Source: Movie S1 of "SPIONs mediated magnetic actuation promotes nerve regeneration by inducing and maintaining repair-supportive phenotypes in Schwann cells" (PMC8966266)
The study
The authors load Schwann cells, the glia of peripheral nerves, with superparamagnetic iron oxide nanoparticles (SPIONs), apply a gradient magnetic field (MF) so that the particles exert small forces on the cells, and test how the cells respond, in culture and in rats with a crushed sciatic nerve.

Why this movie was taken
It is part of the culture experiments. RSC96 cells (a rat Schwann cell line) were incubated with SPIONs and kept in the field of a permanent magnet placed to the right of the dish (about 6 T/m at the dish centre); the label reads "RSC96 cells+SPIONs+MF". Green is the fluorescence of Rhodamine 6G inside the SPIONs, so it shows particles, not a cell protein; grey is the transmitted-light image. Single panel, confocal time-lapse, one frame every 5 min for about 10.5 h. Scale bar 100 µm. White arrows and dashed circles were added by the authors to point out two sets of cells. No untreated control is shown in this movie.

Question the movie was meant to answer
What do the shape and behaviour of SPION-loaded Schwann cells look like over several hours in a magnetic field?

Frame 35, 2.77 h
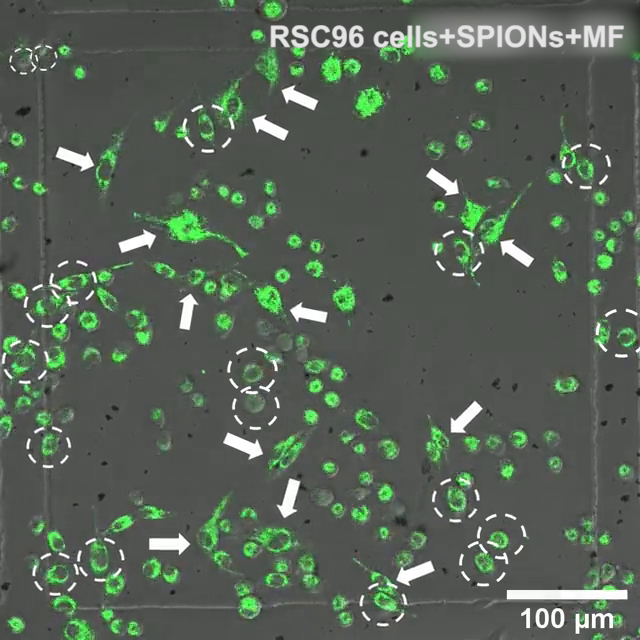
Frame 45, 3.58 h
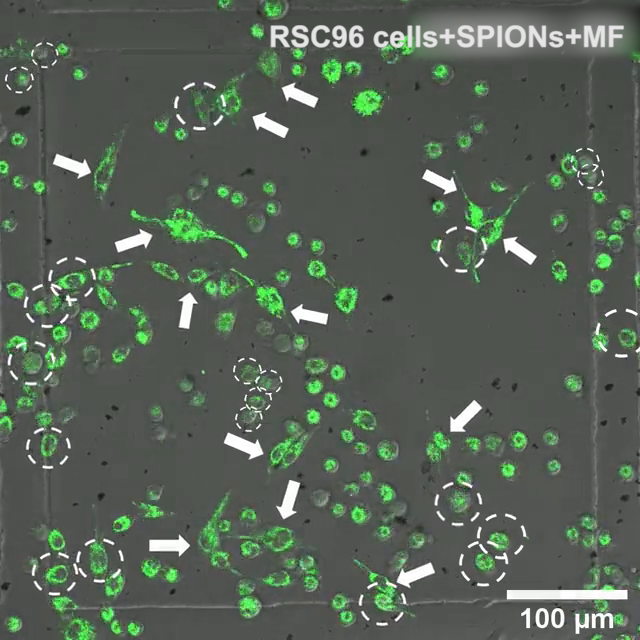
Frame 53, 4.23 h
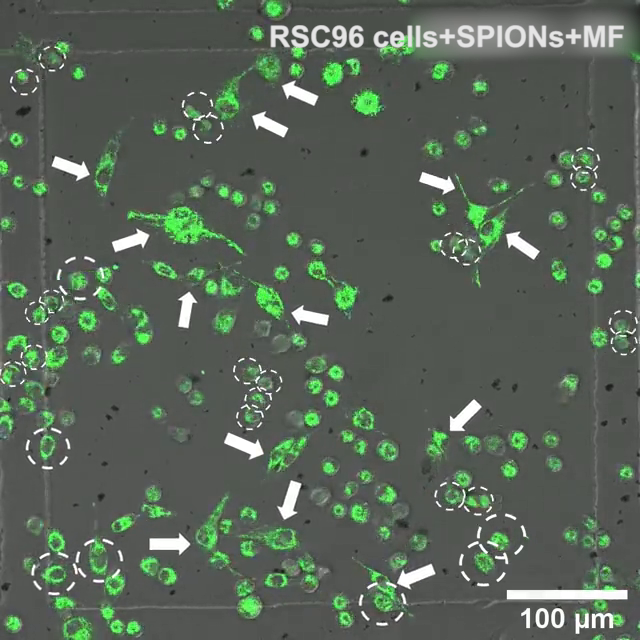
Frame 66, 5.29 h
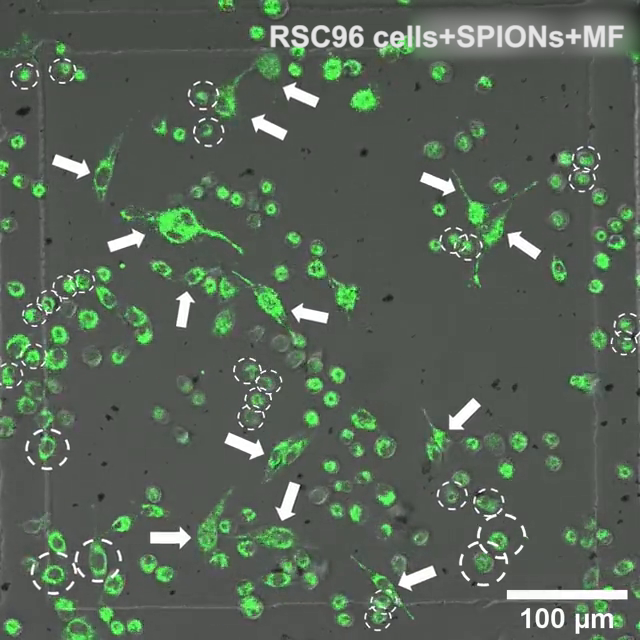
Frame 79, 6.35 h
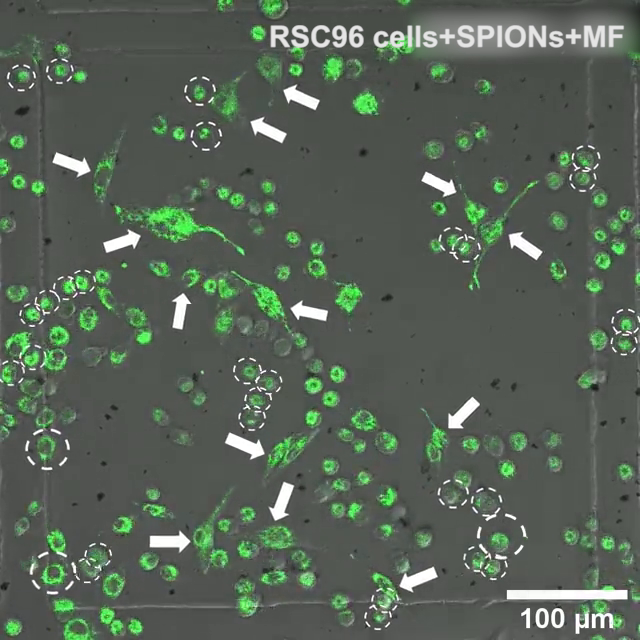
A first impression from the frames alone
Division axis may follow the cell's earlier long axis or process, not the magnet axis. The daughters of the top circled cell, a near-vertical spindle, separate roughly along that direction. The left-cluster spindle, whose process ran nearly along the magnet axis, gives daughters lying side by side on about that line. The upper-right circled cell, near an upward process, gives stacked daughters, and the lower-left oval appears similar. Each cell rounded first, so the axis would have to be remembered. In other adherent cells, retraction fibres and cortical cues carry the interphase axis through rounding. This would explain the scattered pair orientations without any role for the field. The sample is small, and the circled cell at left, a roughly upright oval, seems to give side-by-side daughters at about 9.2 h, so the rule may not be general.

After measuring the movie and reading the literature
No clear shape rule for Schwann cell divisions
Of 17 dividing nanoparticle-loaded Schwann cells in one movie, only three or four (depending on the method) first separated within 30 degrees of their earlier long axis, no more than chance, and the splits did not line up with the magnet either.

When a spread animal cell divides it rounds up first, and in many lines it still divides along the axis it had while spread, because retraction fibres keep a record of its shape. The first reader suspected the same here, from four favourable divisions and one exception. Two tests cannot be done: there is no no-field or no-particle dish, and fibres and spindles are not visible.

I took all 17 divisions circled by the authors and compared each mother's long axis before rounding with the line between the daughters just after splitting. Some named cases hold: the left-cluster spindle within 7 degrees, the upper-right cell within 5 (22 by pixels), the top spindle at 27-40. The lower-left oval is 42 degrees off, and the exception is real at 87.

Together there is no clear rule. Three or four of 17 lie within 30 degrees, five or six at 60 or more, and agreement is no better than shuffled (p 0.81 by hand and by pixels). A spread of 25 degrees would have been found 95% of the time, assuming 15 degrees of error. Against my reading, 3 of the 6 most elongated cells match (p 0.14), so a rule in spindle cells alone stays open. The last axis before rounding, better in HeLa and NIH/3T3, fails too, as does the neighbour signal. Daughter axes do not cluster on the magnet direction (p 0.35, 0.58).

Pairs turn after splitting, at 20 min toward the mother's earlier axis in 12 or 13 of 17 and away in 3 (p 0.014 and 0.003). This was unplanned and insecure: gone at 45-60 min by circles though not by pixels, absent in the elongated subset by circles, not significant against the last axis before rounding, and accompanied by a clockwise excess. Footprint re-occupation by daughters, and correction of tilt after division, are known.

The cause of the scatter is untested. Near-random division in cells without a clear long axis is reported, and most RSC96 cells look rounded in the untreated dish. The green shows particles, which can sit beside the nucleus, so the axis I measured may differ from the cell's; I drew outlines knowing the outcome. The paper uses the circles only for proliferation and, in the passages and figures read, reports no axis. The other movie opened shows rats. Verdict, for these 17 cells: a few true matches, no general rule.

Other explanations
1. Long-axis memory at a typical strength (spread 25 deg or tighter): none of 5,000 simulations gave a value as low as observed, if the particle axis is within 15 deg of the true one. About 5%. A weak rule (spread about 45 deg, 6% of simulations as low) or one limited to spindle cells (3 of 6, p 0.14): about 25%.
2. Alignment to the magnet axis: no clustering (p 0.35 and 0.58). About 5%. Whether the field scatters the axis cannot be tested without a no-field dish.
3. Last axis before rounding, better in HeLa and NIH/3T3 (PMC12193269): no relation. About 5%, limited by 5-min frames and by neighbours inside some masks.
4. Neighbour contact sets the axis: no relation in the green signal around the cell (cos -0.09, p 0.70). About 5%; the measure sees particles, not contacts, and had almost no signal for two cells.
5. The impression of a rule comes partly from viewing pairs after they have turned, e.g. the top pair goes from about 135 to 100 deg with the mother at 95. Not tested directly; about 30% as a contributor.

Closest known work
PMC4910015 (opened), nearest for the question: interphase adhesion geometry guides division; predicted within 30 deg in 55% of cells, 66% if ellipticity >1.3, 44% if below. Same question; here 3-4 of 17.
PMC12193269 (opened): HeLa and NIH/3T3 usually follow the long interphase axis, a subset does not, and the last prometaphase axis predicts better. Here neither predicts.
PMC7614879 (opened), nearest for the later turning: retraction fibres carry interphase shape, daughters respread into the mother's footprint, and spindle tilt is corrected after division. Differs in cell type, tilt out of plane, and a tested cause.
PMC11194556 (opened): worm AB cell turns to the long axis during division, and mouse zygote experiments suggest the mechanism is general; inside a shell.
PMC7521479, PMC6597755 (abstract openings only): interphase axis or retraction fibres guide the spindle.
PMC5368970 (abstract opening only): SPION forces on Schwann cell migration.
Left as new: only a small negative count in SPION-loaded RSC96 cells, and an insecure hint of in-plane turning.

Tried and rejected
Automatic threshold and watershed outlines merged neighbours or split the particle ring; replaced by hand-bounded outlines. Magnet-axis clustering: none. Last axis before rounding: none. Elongated cells only: agreement rises but not beyond chance. Neighbour signal: no relation. One likely uncircled division near (524,436), frames 115-130, mother round, not added. Turning toward the old axis: holds for the earlier axis at 20-30 min over all 17 cells in both tracking methods, but fails in the circle fits at 45-60 min and in the elongated subset, and against the last axis before rounding in both methods; kept only as a weak lead.

